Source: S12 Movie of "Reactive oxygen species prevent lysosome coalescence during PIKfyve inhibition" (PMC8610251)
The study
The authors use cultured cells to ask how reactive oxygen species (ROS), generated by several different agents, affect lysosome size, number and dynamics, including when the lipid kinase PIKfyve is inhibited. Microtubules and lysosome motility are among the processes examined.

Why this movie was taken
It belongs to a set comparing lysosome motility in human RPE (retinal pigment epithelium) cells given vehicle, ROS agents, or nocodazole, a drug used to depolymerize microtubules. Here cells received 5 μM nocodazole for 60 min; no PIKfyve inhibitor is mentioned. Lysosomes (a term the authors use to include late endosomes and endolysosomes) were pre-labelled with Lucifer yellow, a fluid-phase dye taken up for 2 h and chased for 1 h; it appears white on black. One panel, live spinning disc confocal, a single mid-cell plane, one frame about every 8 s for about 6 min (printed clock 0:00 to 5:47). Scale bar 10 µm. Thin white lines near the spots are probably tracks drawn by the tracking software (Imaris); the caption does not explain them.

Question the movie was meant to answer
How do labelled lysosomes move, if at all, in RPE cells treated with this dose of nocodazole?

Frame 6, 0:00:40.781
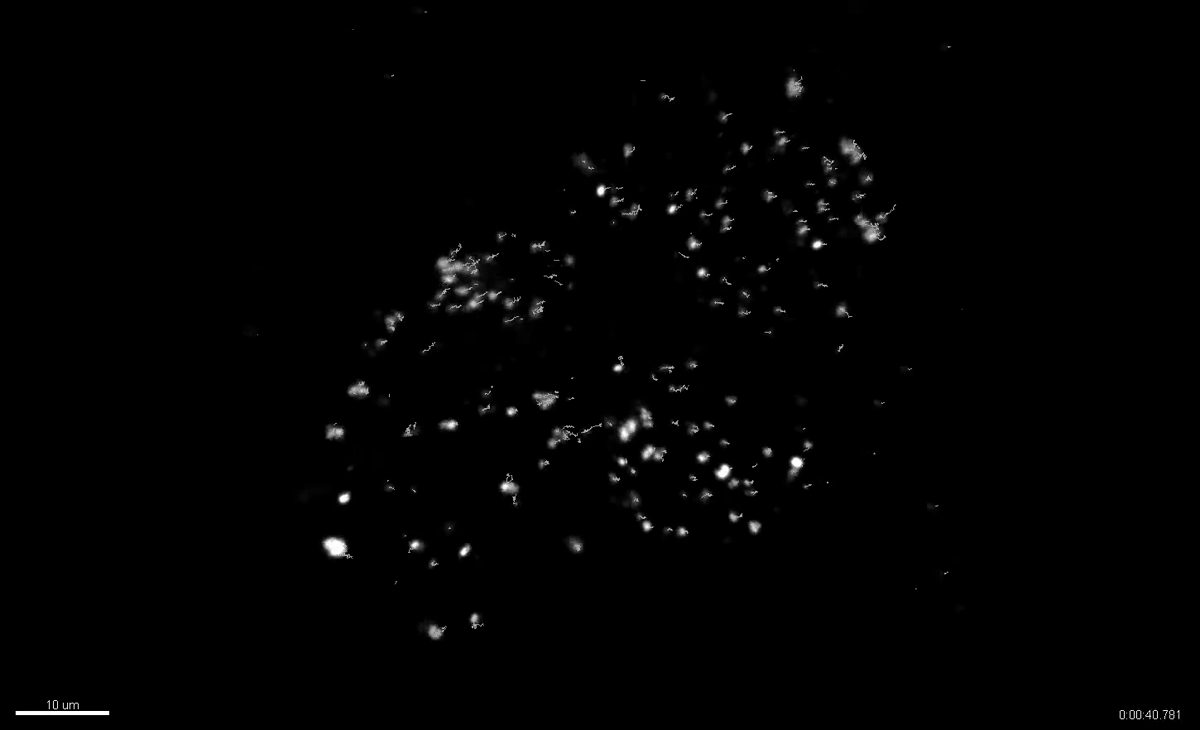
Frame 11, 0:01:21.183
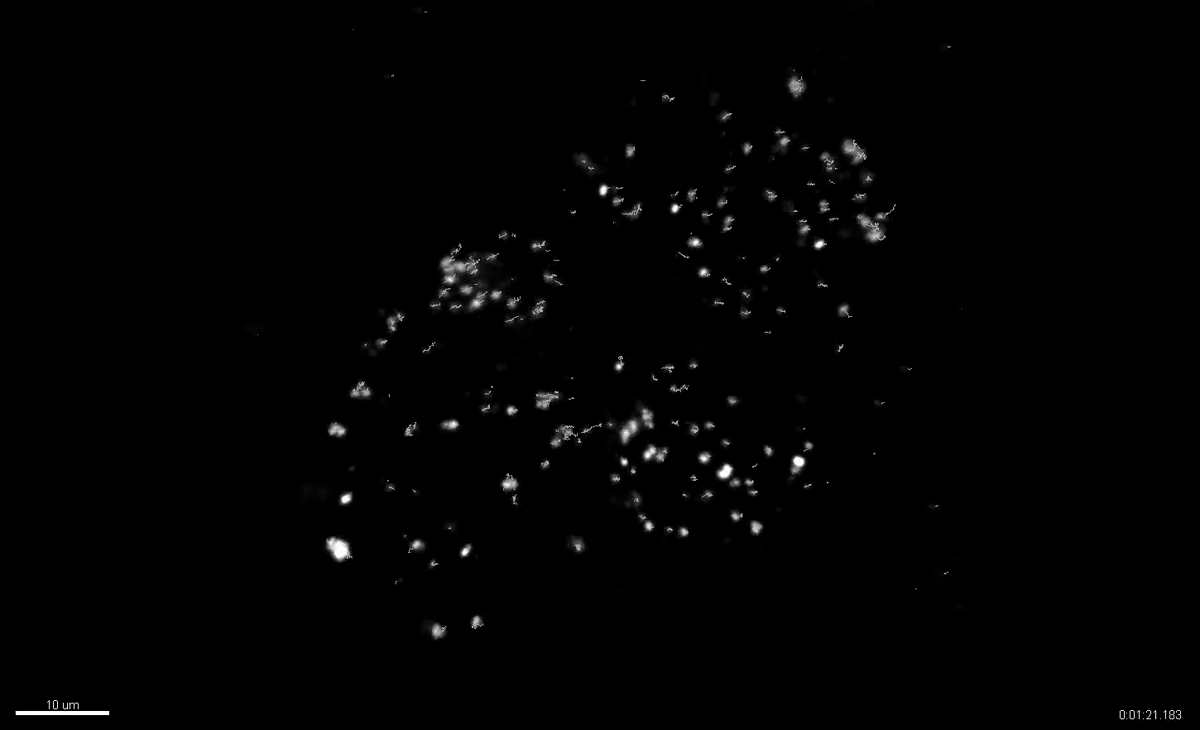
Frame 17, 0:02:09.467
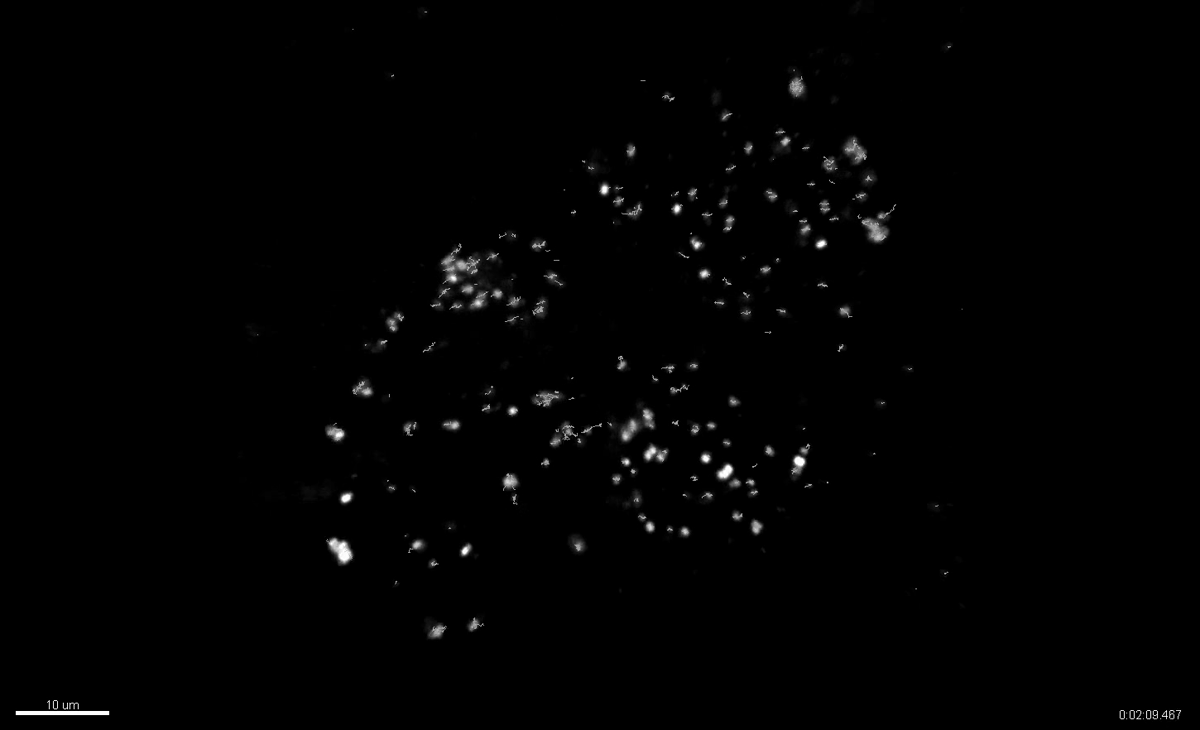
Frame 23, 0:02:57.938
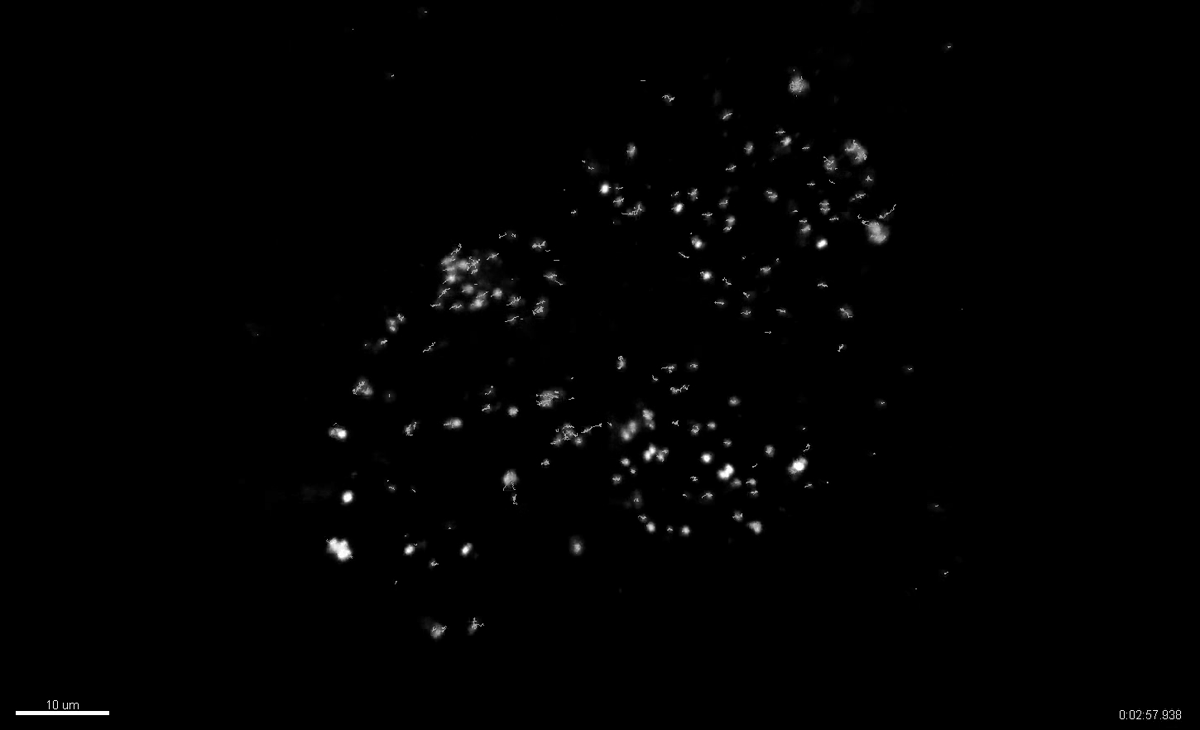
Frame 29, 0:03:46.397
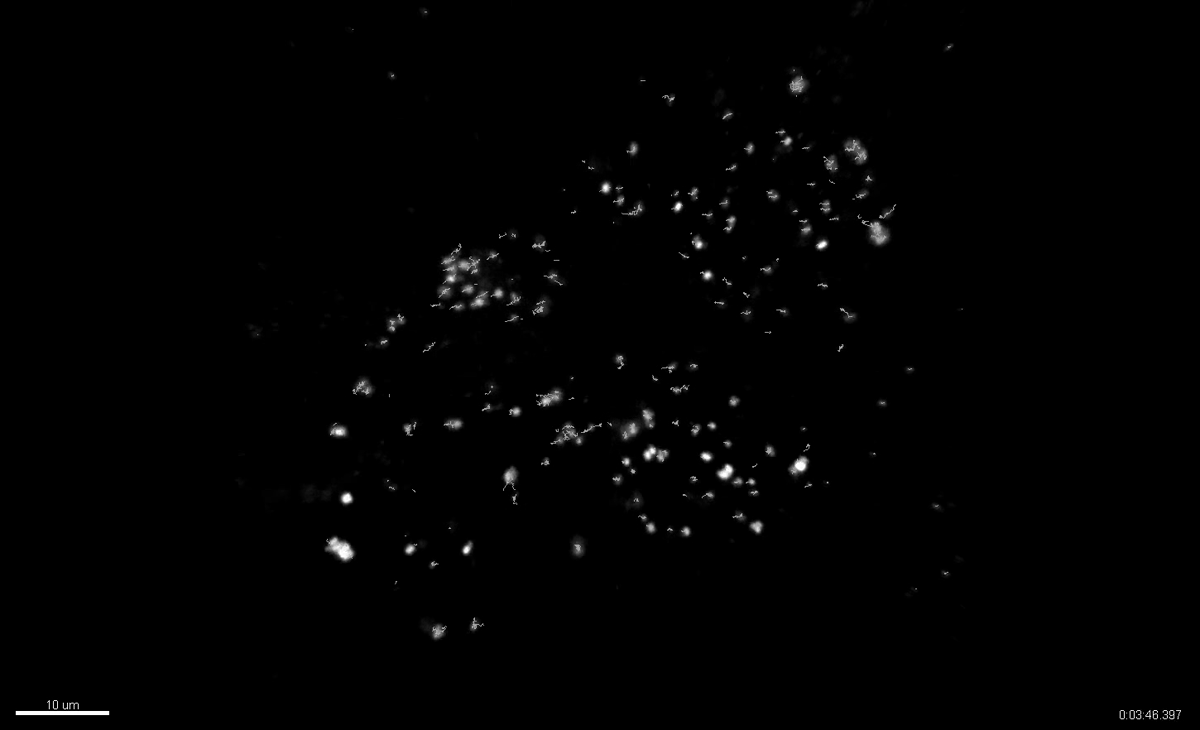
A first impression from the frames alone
A lysosome body extends a curved process and leaves a separate dim lysosome despite nocodazole. Seen: between about 0:17 and 0:25 one body of a compact group stretches into a narrow curved process about 2-2.5 µm long. By 0:33 the process is gone and a separate dim lysosome lies about 2.4 µm away. It stays there for minutes, then fades below detection by 4:51. Nearly every other lysosome is caged. Known from other cells: kinesin can draw lysosomal tubules along microtubules, and actin marks some lysosome fission sites. Inference: this may be tubulation with scission using a nocodazole-resistant microtubule or actin. It could also be a small lysosome slipping out fast enough to smear. Fission that persists without a microtubule network would bear on how lysosome number is set.

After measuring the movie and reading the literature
One lysosome stretches, possibly splits, despite nocodazole
Once in this movie, in a cell given a drug meant to dissolve its microtubule tracks, a lysosome body stretched into a curved arm and a separate dimmer spot was left 2.4 µm away, which may be a true split or two overlapping lysosomes pulling apart.

Lysosome number reflects a balance of fusion and fission. Damage-induced lysosomal tubulation has been reported to be blocked by nocodazole (PMC12459091), so a lysosome that appears to draw out an arm and divide in nocodazole deserves a check.

What cannot be tested comes first. There is no membrane marker, z-stack, tubulin or actin image, so neither scission nor independence from microtubules can be shown. The claim rests on 1 event in 1 movie.

That event is real in the pixels. A rounded lobe in a compact group (frames 1-2) becomes a continuous curved arm reaching 2.2-2.5 µm in frame 3, shows a bulb and neck in frame 4, and by frame 5 a separate spot sits about 2.4 µm away. The parent changes shape as well: its axis ratio goes from about 1.2 to 2.1 and back to 1.27 by frame 9. The lobe loses about 4.3k displayed units while the spot holds 3.5-5.0k. Drift, repeated frames and the track overlay do not explain it. Smear predicts a somewhat dimmer streak, and in frame 4 the bulb is already in place with the parent still stretched. The spot lasts to about frame 36, then vanishes while all 12 matched dim bodies remain, perhaps by focus or the display floor.

Several measurements go against a simple split. The arm is as wide as the daughter spot, so no thin tubule is resolved. The neighbouring body brightens, the group total rises 3-10%, and the lobe goes on losing signal later without another split, so the dye balance is suggestive only. Another body leaves a bright doublet in this movie as a plain moving spot. I put true division at about 55% and overlapping lysosomes pulling apart at about 32%.

The cause is untested. RPE motility at 5 µM is reduced, not abolished, two bodies here travel 2-3 µm, and no figure viewed shows microtubules after nocodazole. Resistant microtubules and actin at fission sites are both reported.

In 5 other movies, 0 showed the same sequence and 1 (S13, 10 µM) a looser lookalike whose dye does not balance. Absence is not established: overlays hide much of the signal, one detector missed the known event, and no H2O2 candidates were viewed.

The paper uses these movies for motility and mentions fission modes only generally. This is one well-measured example of a known kind of event, in a condition where it might be rarer. It is a reason to image membrane, tubulin and actin together, not a finding by itself.

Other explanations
1. Overlapping or tethered lysosomes pulling apart as a chain, about 32%. For: compact group; same dye balance expected; arm width equals daughter width; a plain neighbour leaves a bright doublet at f32-36. Against: continuous arm in f3, parent stretches to axis ratio about 2.1 and recoils; several bodies would have to line up.
2. Body arriving from above or below the plane, about 7%. For: group total rises 3-10%. Against: the arm links the spot to the lobe, and the lobe falls as the spot appears.
3. Exposure smear of a fast small lysosome, about 3%. Against: plateau 60-65 in f3 against simulated 22-53; the nearest case (f4 source, 10 px) gives 53, so brightness alone is a modest margin; but in f4 the bulb is at its endpoint with the parent still stretched.
4. Drift, overlay, splice or compression, about 3%. Against: shift <=0.1 px, no duplicates, static overlay, not on a refresh frame.

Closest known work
Nearest: PMC12459091 (opened at its nocodazole passages): in U2OS cells with LRRK2 and LLOMe, lysosomal tubules grow on tyrosinated microtubules and divide; nocodazole blocks tubulation; a few resistant acetylated/detyrosinated microtubules remain. Same: tubule then fission. Differs: damage-induced, and blocked by nocodazole.
PMC11245118 (opened in part): ER-associated actin marks lysosome fission sites; latrunculin B lowers endosome and lysosome fission 40-52%. No nocodazole passage returned.
PMC12896057 (opened in part): nexilin/myosin II/Ca2+ in late endosome/lysosome fission, imaged every 10 s; no microtubule-depolymerization test in the passages returned.
PMC6697732 (opened in part): autolysosome tubulation needs WHAMM actin and KIF5B; lysosome tubulation described as microtubule-dependent.
Others seen only as search openings. Left as new: one possible division in a nocodazole-treated RPE cell, without proof that microtubules were absent.

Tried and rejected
Drift, duplicate frames, splicing. Overlay as cause. Exposure smear by simulation. Out-of-plane arrival: weakened, not excluded, because the group total rises. Transient detector: flags the known event at f3 but its elongation filter does not; most viewed hits are movers or wobbling bodies. Persistent-new-spot detector: missed the known event, so discarded for rates. Comparing event rates across drugs: density, brightness and overlay differ. Thread in f5-12 as a lasting tether: probable compression residual.

